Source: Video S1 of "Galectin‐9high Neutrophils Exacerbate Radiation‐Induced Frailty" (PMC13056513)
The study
The authors irradiate a patch of dorsal skin of C57BL/6J mice with a single 60 Gy X-ray dose, the rest of the body being shielded, and study circulating neutrophils, the spleen, the bone marrow and distant organs over the following 80 days.

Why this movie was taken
It is one of three co-culture movies comparing different pairings of macrophages and neutrophils. From the caption order, this should be the control pairing, with both cell types from sham (non-irradiated) mice; the file itself carries no label, so this is not certain. Bone marrow macrophages and circulating neutrophils were obtained by flow sorting. The neutrophils were stained with the dye DiO before mixing (green); the macrophages are not described as stained. The grey image appears to be transmitted light. Single panel, 20 frames. Imaging was on a SpinSR confocal live-cell workstation; the methods give 72 h of co-culture, but the frame interval and scale are not stated and no clock is printed.

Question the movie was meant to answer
What happens to the green-labelled neutrophils over time when they are cultured with bone marrow macrophages?

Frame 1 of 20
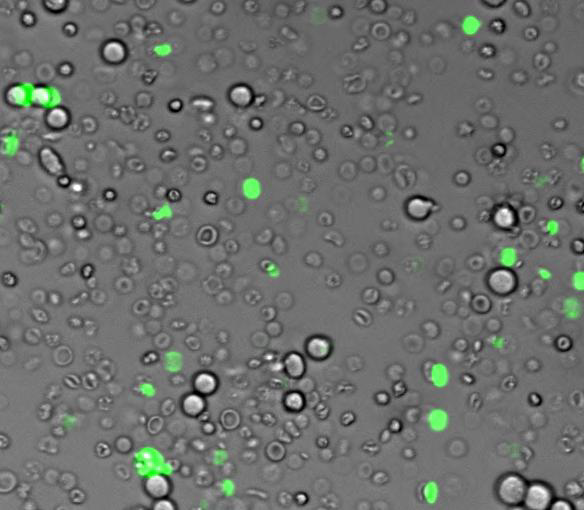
This co-culture pairs short-lived neutrophils with the phagocytes that normally dispose of them. Isolated human neutrophils typically enter apoptosis within about 24 h of culture and expose phosphatidylserine [PMC11706505]; in the body, macrophages of the bone marrow, spleen and liver bind, engulf and digest such cells (efferocytosis), so that they do not burst and spill proteases and DNA. The experiment asks how efficiently this happens, with this movie probably giving the sham baseline against which irradiated cells are judged. DiO sits in lipid membranes, so it marks neutrophils, dead or alive, and also debris. It can pass between other co-cultured cell types without engulfment [PMC4175751], so a DiO-positive macrophage is not by itself proof of eating.

At the start, the cells are mostly dispersed and rounded, with little sign of spreading on the substrate. Some two dozen DiO-positive bodies are scattered about, many compact and smooth like intact neutrophils, others small or irregular, which may be fragments; the faint ones may simply be out of focus. The large, refractile round cells are probably macrophages not yet spread, and most carry no DiO. The many small unlabelled discs, rings and crenated cells resemble red cells, suggesting an impure sort. DiO already overlaps two large cells, and a large, lobed DiO-positive mass with dark holes abuts another. These could be adhesion, early uptake, clumped neutrophils or large cells that were stained before mixing; one frame cannot tell.

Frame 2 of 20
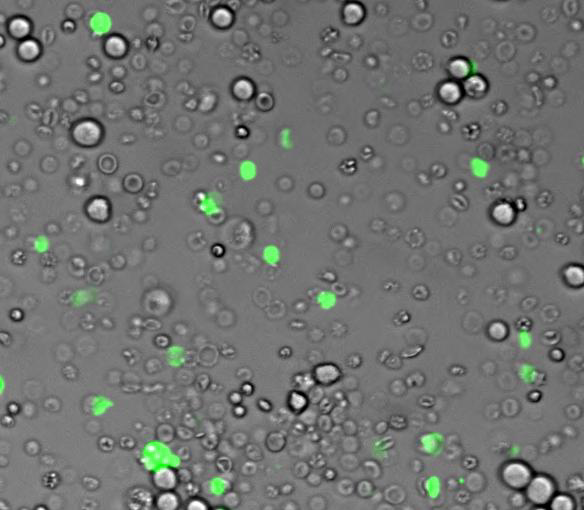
The co-culture is still in an encounter phase: most cells are not yet anchored, so contacts between neutrophils and presumed macrophages form by chance and many do not last. Most cells between the two frames cannot be matched one to one, which fits settling and drift between widely spaced time points better than crawling. The two large cells overlapped by DiO earlier are no longer identifiable, so that contact cannot be counted as uptake.

A few cells are already stuck. Two DiO-positive bodies, one dim and patchy and one bright and compact near the corner, have kept their places. The lobed DiO-positive mass still abuts its large neighbour, and a group of large cells near the corner has held its place, suggesting local adhesion. One anchored large cell in the lower field has turned from round to angular, the first sign that such a cell is changing shape on the substrate. Elsewhere, a small DiO-positive body now lies against a cluster of three large cells, at their edge rather than clearly inside.

Roughly twenty DiO-positive bodies remain, many compact and bright, so widespread clearance is not evident. Most other large cells stay round; a few paler, granular ones could be spreading, dying or out of focus.

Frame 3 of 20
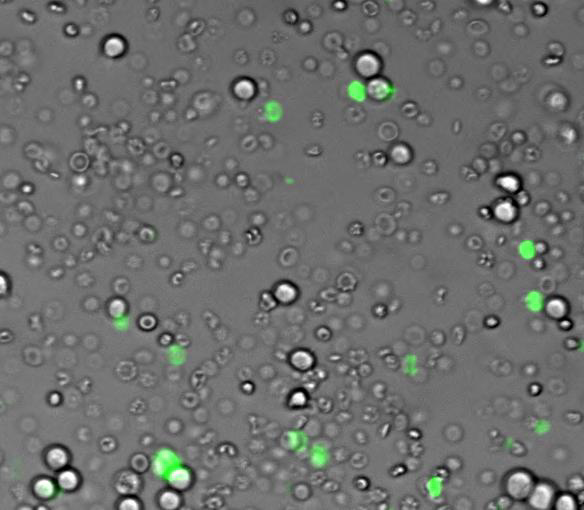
Neutrophils and presumed macrophages are now meeting more often, and some pairs may be moving from loose contact to firm binding. At least four large round cells touch or overlap DiO signal. In the upper field, one has a compact DiO body at one side and more DiO along the opposite edge. In a new trio, DiO overlies one member.

The most informative site is the persistent lobed mass. It has become smaller and smoother, and DiO now extends over its large neighbour. That could be early engulfment or membrane transfer, but an overlying neutrophil or a rearranged clump would look similar.

DiO-positive bodies number about fifteen, slightly fewer than before, but many unlabelled cells have also been replaced, so drift explains the drop as well as clearance does. The corner group and a few other large cells have stayed in place, suggesting that some are anchoring, although they remain round rather than spread.

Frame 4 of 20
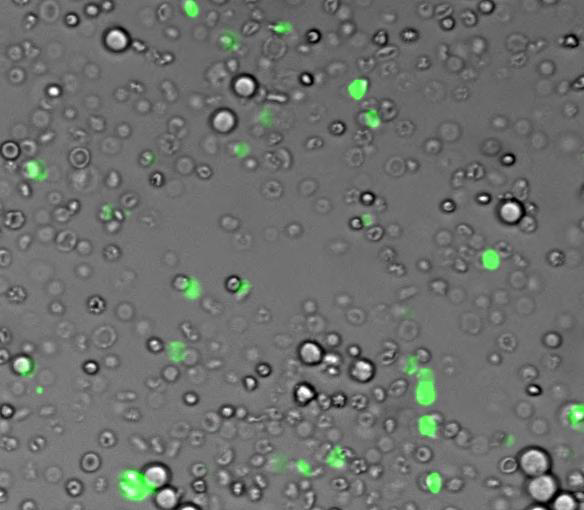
Contacts between neutrophils and presumed macrophages are still reversible, and this interval weakens the suggestion of firm binding. The large pair in the upper field has gone, while a DiO-positive body remains almost exactly where it sat beside them. The trio with one DiO-overlapped member is also missing. At the lobed mass, the dark holes are visible again and its large neighbour is now largely free of DiO. The earlier overlap was therefore more likely an overlying neutrophil or a shifting clump than engulfment.

DiO-positive bodies are back to about two dozen, so the previous drop was cells leaving the field or focal plane rather than clearance. Several labelled bodies hold their positions while unlabelled neighbours are replaced, which suggests that some neutrophils have begun to adhere. New DiO-positive cells lie close together in a short column; one stepped, elongated profile could be two overlapping neutrophils or one that moved during the scan. One large round cell near the edge overlaps DiO, but uptake cannot be judged.

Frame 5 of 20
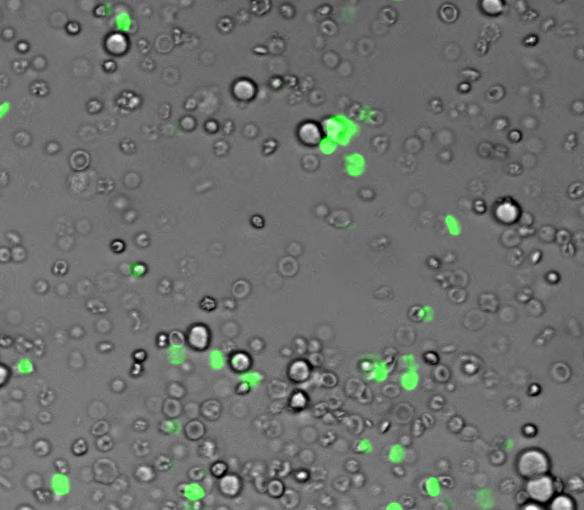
Neutrophils and presumed macrophages are still exchanging partners, with no net clearance: about two dozen DiO-positive bodies remain, many compact and bright. The lobed mass followed since the start has gone, together with its large neighbours, so that association was less firmly anchored than its persistence suggested. A similar irregular DiO-positive mass, with a smaller labelled body beside it, now abuts a large cell in the upper field. It could be the same mass carried there or newly clumped neutrophils, and the large cell itself carries no obvious DiO.

The best uptake candidate is a newly arrived large round cell in the lower field. It has a small DiO spot within its outline, while a larger labelled body touches its edge. This could be an ingested fragment or acquired membrane, but a fragment lying above or below would look the same. Several large cells, including the corner group, hold position yet stay round, so they may be settled without having spread.

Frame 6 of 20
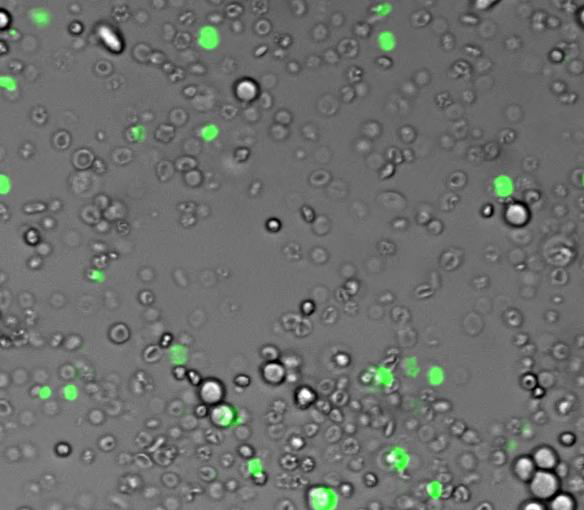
Contacts are still turning over, but this interval gives the strongest overlap so far between DiO and presumed macrophages. In the lower field, one large round body shows DiO across most of its interior with a brighter patch along one side, and another, touching a large partner, carries DiO over the side away from that partner. In both, the label outline is about as wide as the whole sphere and wider than a typical neutrophil, so the large cell itself may be labelled, by uptake, membrane transfer or staining before mixing; an overlying clump would look similar. The label is displaced to the same side as in the overlapped spheres of earlier frames, so its lopsided look is probably optical. Neither body can be traced back to the earlier uptake candidate.

The irregular DiO-positive mass and its neighbour have left, so that contact was not stable either. A little over twenty DiO-positive bodies remain, arguing against net clearance. A few labelled bodies hold position, probably adhering, while the corner group appears to have gained a large member.

The smooth, strongly refractile spheres carry no marker, so calling them macrophages remains an inference. They are probably cells, though: an anchored one in the lower field has gone from round to angular with an uneven interior.

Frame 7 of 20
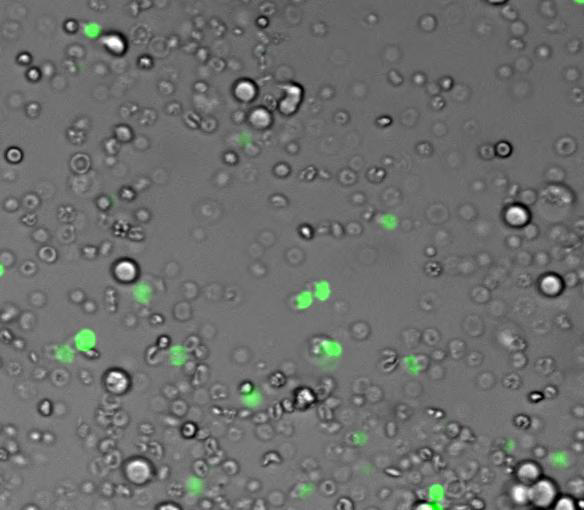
Neutrophils keep changing partners: about twenty DiO-positive bodies remain, and several hold their positions, probably adhering. The labelled area is about a third smaller than one interval ago, partly because the two strongest uptake candidates, the large round bodies overlapped by DiO, are no longer where they were. Nearly all the large spheres now in view lack DiO; one cut off by the lower edge overlaps it, beside a labelled body that has stayed put. Uptake in the two candidates therefore remains unproven, because they may simply have drifted away.

A more informative contact may be a bright DiO-positive body pressed against a pale, granular unlabelled cell in the open central area. A very similar doublet sat nearby in the previous frame, so this could be a bound pair moving together, although the wide interval prevents firm tracking. DiO is concentrated on one side, which fits attachment or overlap better than completed engulfment. Just above, two labelled bodies nearly touch, perhaps neutrophils beginning to aggregate.

The anchored cell in the lower field that had become angular now has a lobed, granular outline and still no DiO. It could be a macrophage spreading or a cell blebbing as it dies.

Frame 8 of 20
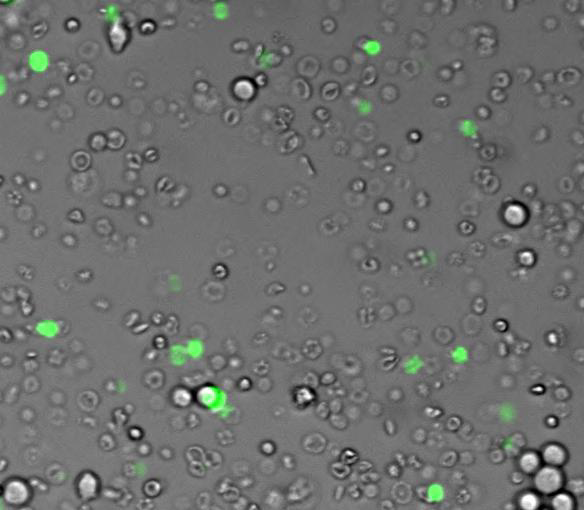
Neutrophils and presumed macrophages continue to trade contacts, and a new pairing gives another possible, unproven case of uptake. One of two adjoining large spheres carries what looks like a bright DiO crescent on the side away from its partner, with a smaller labelled lobe projecting outside. The label outline is as wide as the whole sphere, and the bright interior hides DiO in the overlay, so this is better read as a large cell labelled over most of its surface than as a neutrophil half engulfed. The label is again displaced to the same side as in earlier overlapped spheres, so that side carries no biological meaning. Uptake, membrane transfer or a large cell stained before mixing would all fit. It resembles the pair noted two frames ago, although its absence in between prevents linking them.

The granular-cell doublet and the two nearly touching neutrophils have gone, so neither contact can be called stable. A labelled cell that stayed put has gained a brighter neighbour, perhaps by adhesion. DiO-positive bodies number nearly twenty, but their total area stays below that of the first six frames, so a slow loss may have begun. The corner group has rearranged and gained a member, all without obvious DiO. In the upper field, a refractile body is now spindle-shaped, possibly a cell elongating, though movement during the scan could stretch it.

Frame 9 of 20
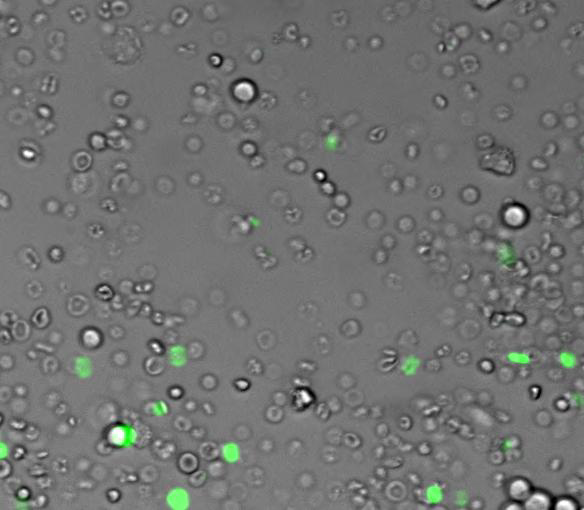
Neutrophils are still exchanging partners, and most contacts do not outlast one interval. The adjoining spheres, one with a DiO crescent, are no longer there. A single large sphere lower down now carries DiO on the same side, its labelled edge against a pale granular cell. Here too the label outline is as wide as the sphere and merely displaced, as in the overlapped spheres of earlier frames, so it fits a large DiO-bearing cell better than a neutrophil being swallowed at one edge. How that cell became labelled was not seen.

The brighter neighbour noted last time has gone while its dimmer companion stayed, so their contact was probably not adhesion. That companion and two or three other labelled bodies hold position, probably adhering. The dim companion has kept about the same DiO signal since the start, so the dye is not fading noticeably. The upper field has lost nearly all its DiO-positive bodies, but its unlabelled cells were largely replaced too; with roughly eighteen labelled bodies overall, redistribution explains this better than clearance.

Two larger granular bodies have appeared there, one angular. They could be macrophages or dying cells; neither carries obvious DiO.

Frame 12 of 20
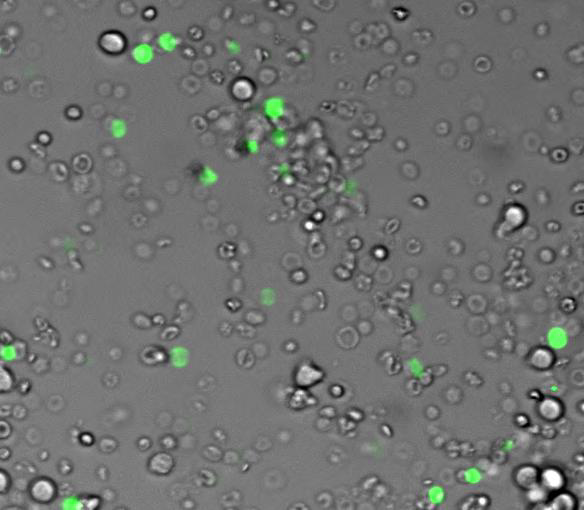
Neutrophils and unlabelled cells are now gathered into a clump, but uptake is still not evident. A large aggregate of mostly unlabelled small cells, with several DiO-positive bodies among them, lies below an anchored sphere in the upper field. It appeared within one interval, so it more likely drifted or settled in than assembled by chemotaxis; cell stickiness or DNA from dying cells could hold it together.

The DiO-edged sphere persisted for one more frame, slightly displaced, then left. Its label stayed on the same side although the cell had moved, as expected if the side is set by the imaging rather than by a neutrophil being engulfed there.

A newly settled sphere near the corner group stayed put while its labelled neighbour changed: a smaller DiO-positive body on one side was replaced by a clearly larger one on the other, so these were probably two passing cells. No DiO shows inside the sphere, consistent with touch without ingestion. A pale granular cell in the lower field has also settled, unlabelled. About twenty DiO-positive bodies remain, and three have not moved for many frames, so neutrophils lying on the substrate are not being removed.

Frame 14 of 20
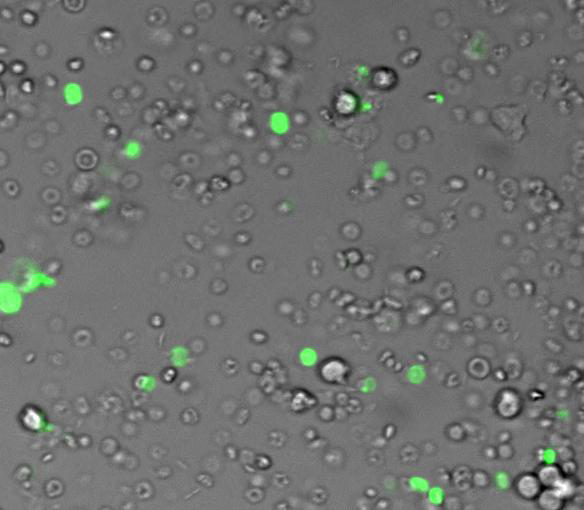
Neutrophils remain mostly uncleared, and the aggregate seen last time did not hold together. It was gone one frame later, so it was a passing clump rather than a stable assembly around phagocytes. DiO-positive bodies dipped to about a dozen and then returned to about twenty, which again points to redistribution. The two large upper-field spheres that had held their places since the start left together in this interval. They had been anchored for most of the movie, so this may be detachment, which can accompany cell death, or a disturbance of the culture; the stuck labelled bodies stayed. The settled granular cell in the lower field is also gone.

The most notable newcomer, at the left edge, is a uniformly bright DiO-positive body wider than most labelled neutrophils, touching a ragged, tapering labelled mass. It could be a swollen dying neutrophil, a clump or a macrophage loaded with neutrophil membrane, but its arrival was not followed. The ragged mass suggests torn or stretched membrane, possibly from cell death.

Small DiO-positive pieces now lie beside two granular-looking spheres in the upper field and another lower down, with a labelled body touching the persistent corner group. These are contacts; internalisation is not shown.

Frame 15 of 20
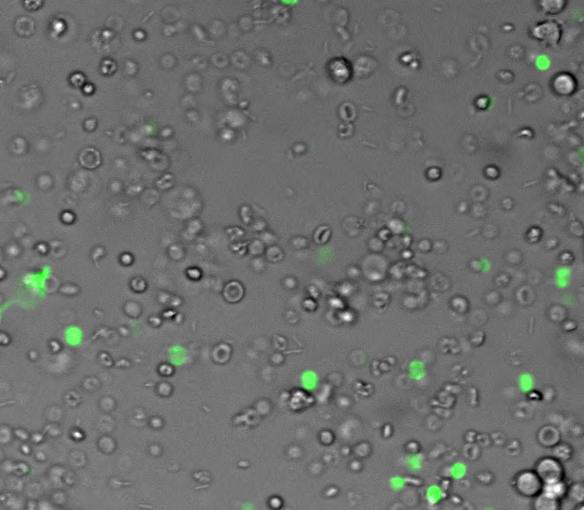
The ragged DiO-positive mass at the left edge is probably a neutrophil, or several, coming apart while stuck to the substrate. It stays near its place as most neighbours are replaced, but its single taper has become a compact angular core with several points, trailing a faint labelled veil. Membrane spilling from a dying cell could look like this, as could a spreading macrophage that had acquired DiO; NETs cannot be judged because DiO does not report DNA. The swollen body beside it has gone, so whether it burst, merged or drifted away is unknown.

No upper-field sphere now has DiO pieces beside it; one similar granular sphere nearby is unlabelled, so those contacts left no visible uptake. A bright neutrophil now touches the granular, lobed cell that has been anchored since the start, when it was a smooth sphere. Neither obviously contains the other. The corner group persists but has lost its labelled contact. Fifteen to twenty DiO-positive bodies remain, so clearance is still not evident.

Thin unlabelled rods look more numerous; they may be debris, edge-on red cells or bacteria.

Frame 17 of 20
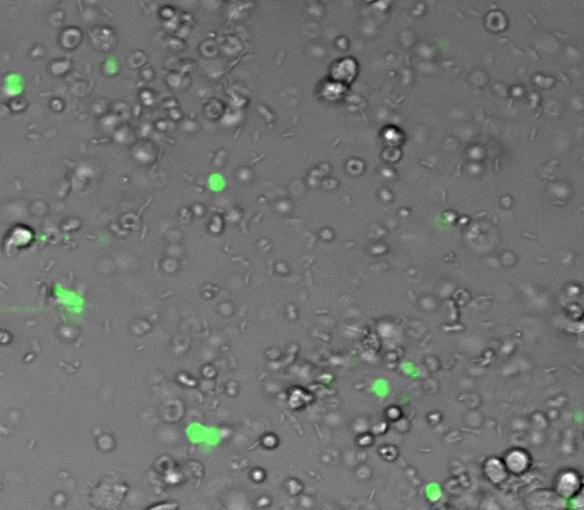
The neutrophil population now looks to be thinning and decaying. DiO-positive bodies fell to about ten and recovered to about fourteen, fewer of them compact and bright than before. The dim, patchy labelled body that had sat in one place since the start has disappeared, after holding a nearly constant signal until one frame ago. It went abruptly, with no large cell seen taking it, which fits detachment better than gradual digestion. Drift could explain the wider loss, and uptake is not shown.

The ragged mass has shifted by about two neutrophil diameters over two intervals while its core becomes bar-like. Its trailing veil narrows to a faint straight thread reaching back the way it came, suggesting sticky membrane, perhaps from a dead neutrophil, drawn out as the mass is dragged along, rather than a spreading macrophage. A refractile cell nearby has a slight DiO tinge and small labelled beads in line beside it; fragment uptake or shed membrane could produce this.

Thin rods, some in chains or angled pairs, are now widespread, making bacterial contamination more likely than edge-on red cells. Bacteria could hasten neutrophil death and occupy macrophages, complicating any efferocytosis baseline.

The granular cell remains without its neutrophil partner, so that contact was reversible. One neutrophil near the corner group has stayed throughout, and a bright labelled doublet has appeared, probably two adherent neutrophils.

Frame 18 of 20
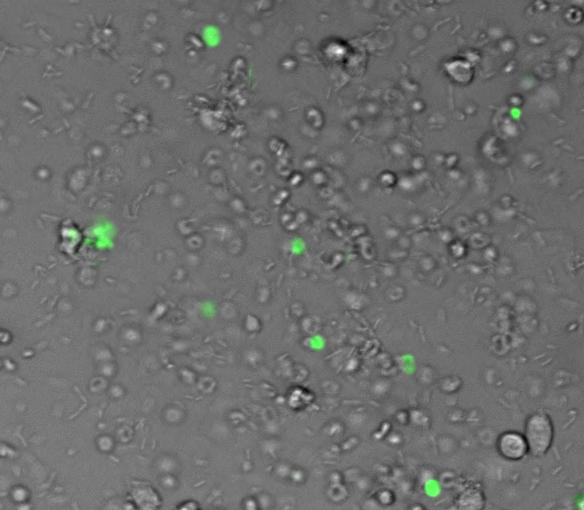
The most suggestive contact in recent frames has formed: a refractile, granular cell carries DiO within its outline, with an irregular, lobed DiO-positive mass joined to its side. A phagocyte tearing membrane from a dying neutrophil could look like this, but so could a fragmenting neutrophil stuck to or lying over another dying cell. The faintly tinged refractile cell and the ragged mass have both left their earlier sites. The new mass has the same labelled area as the ragged one, so they have probably met here, though this cannot be traced. The ragged mass was already being displaced, so it was less firmly stuck than I inferred.

DiO-positive bodies number about ten, and the bright doublet has gone; drift could still explain this. The neutrophil near the corner group stays bright and compact. Another fixed labelled body, patchy ever since it settled, is only a little dimmer. Neither shows progressive loss of label.

The corner group has lost a member, and one of the two left is a flatter, granular oval rather than a smooth sphere. It could be a macrophage beginning to spread or a dying cell.

Rods are denser and cluster around some cells and debris, strengthening the case for bacterial overgrowth, which could itself be killing neutrophils.

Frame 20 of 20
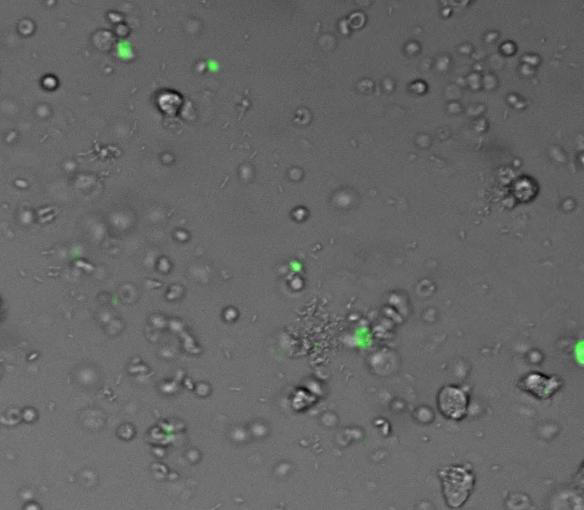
The co-culture ends sparse and degraded, with fewer neutrophils but no demonstrated efferocytosis. Only about five bright DiO-positive bodies and a few faint specks remain; unlabelled cells have thinned as well, so death, detachment or a change in focal plane could explain the loss as well as uptake. The granular cell joined to the lobed DiO mass left within one interval, so that contact cannot be followed to ingestion. The long-lived neutrophil near the corner group and the fixed patchy body both stayed one more frame with little change in label, then disappeared together. That abrupt, shared loss fits detachment better than two separate engulfments. The granular, lobed cell anchored since the start is still in place and still without DiO.

Free rods have become scarcer while a dense clump of small particles has formed at a persistent cluster, probably bacteria aggregating on dead-cell material. A patchy DiO-positive body lies against it, perhaps a dying neutrophil caught there.

The corner's smooth spheres have given way to granular, angular or tapered cells, one with a tiny DiO speck. They could be macrophages holding a fragment, or dying cells with debris stuck on. If this is the sham control, probable contamination makes it a poor efferocytosis baseline.

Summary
Macrophages normally recognise apoptotic neutrophils by exposed phosphatidylserine, then engulf and digest them. DiO follows neutrophil membrane, so it marks intact neutrophils, fragments and any cell that acquires them. In this movie, DiO-positive bodies averaged about 22 in frames 1–6, 17 in frames 7–15 and 8 in frames 16–20, ending at about five; their total area fell to roughly 64% and then 30% of its early value. Dips and recoveries show that drift through the field adds to this. Labelled bodies repeatedly touched large round cells, but most contacts were lost within one or two frames. Three labelled bodies stayed fixed for most of the movie (frames 1–16, 1–19 and 3–19) with little loss of signal, then vanished abruptly. One large cell stayed anchored throughout, turning from a smooth sphere into a granular, lobed cell without taking up visible DiO. From frame 14 a ragged DiO-positive mass was seen, probably dying neutrophil material. Unlabelled cells also thinned late, as rod-shaped particles spread. Clock times are unknown; if the 20 frames evenly span 72 h, each interval is nearly 4 h and the steep decline falls in the last 15 h or so.

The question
The movie answers this partly. DiO-labelled neutrophils thin slowly from about frame 7 and steeply after frame 15. It does not show that macrophages removed them: no neutrophil was followed from binding to ingestion, and the fixed ones disappeared suddenly, more like detachment than digestion. Their steady signal argues against dye fading. It does not prove they were alive, since a related dye, DiI, persists in dead cells [PMC10353338]. Large DiO-labelled spheres (frames 1, 6, 8–10) are better read as large cells already carrying label than as neutrophils half engulfed: the label is as wide as the sphere in the clearest cases and always displaced to the same side. They may have acquired membrane or been stained before mixing; DiO can transfer in co-culture [PMC4175751]. The frame 18 granular cell with DiO within its outline is the most suggestive case, but it had gone at the next frame. In the companion movies, labelled bodies also fall in Video S2 (about 30 to under 10) but not in Video S3 (37 to 39), where DiO gathers on clusters of large cells. The pairings are unlabelled, and with no neutrophil-only culture this difference cannot be assigned to efferocytosis.

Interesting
Thin rods are sparse early, obvious by frame 15 and accompanied by a dense particulate clump in frame 20. Bacterial overgrowth is likely (fairly confident) and not confined to this movie: similar rods fill the field of Video S2 from about frame 13, and the background of Video S3 becomes textured late, though rods are less clear there. It could kill neutrophils or occupy phagocytes in every pairing. Gram staining, plating or 16S PCR would test this, as would repeating the culture with verified sterility.

The smooth refractile spheres are probably cells rather than lipid droplets (fairly confident), because one was followed in place as it became angular, lobed and granular, and the corner spheres gave way to granular, angular cells late on. Whether this is macrophage spreading or death is unclear. F4/80 and a viability dye would separate these.

The ragged DiO-positive mass trailed a veil in frame 15 that became a thread by frame 17, as it moved about two neutrophil diameters away from the thread's far end. This could be membrane pulled from a dying neutrophil, or material associated with a NET (moderate confidence for membrane, low for NET). Extracellular DNA dye, citrullinated histone staining and DNase, with faster z-stacks, would distinguish them.

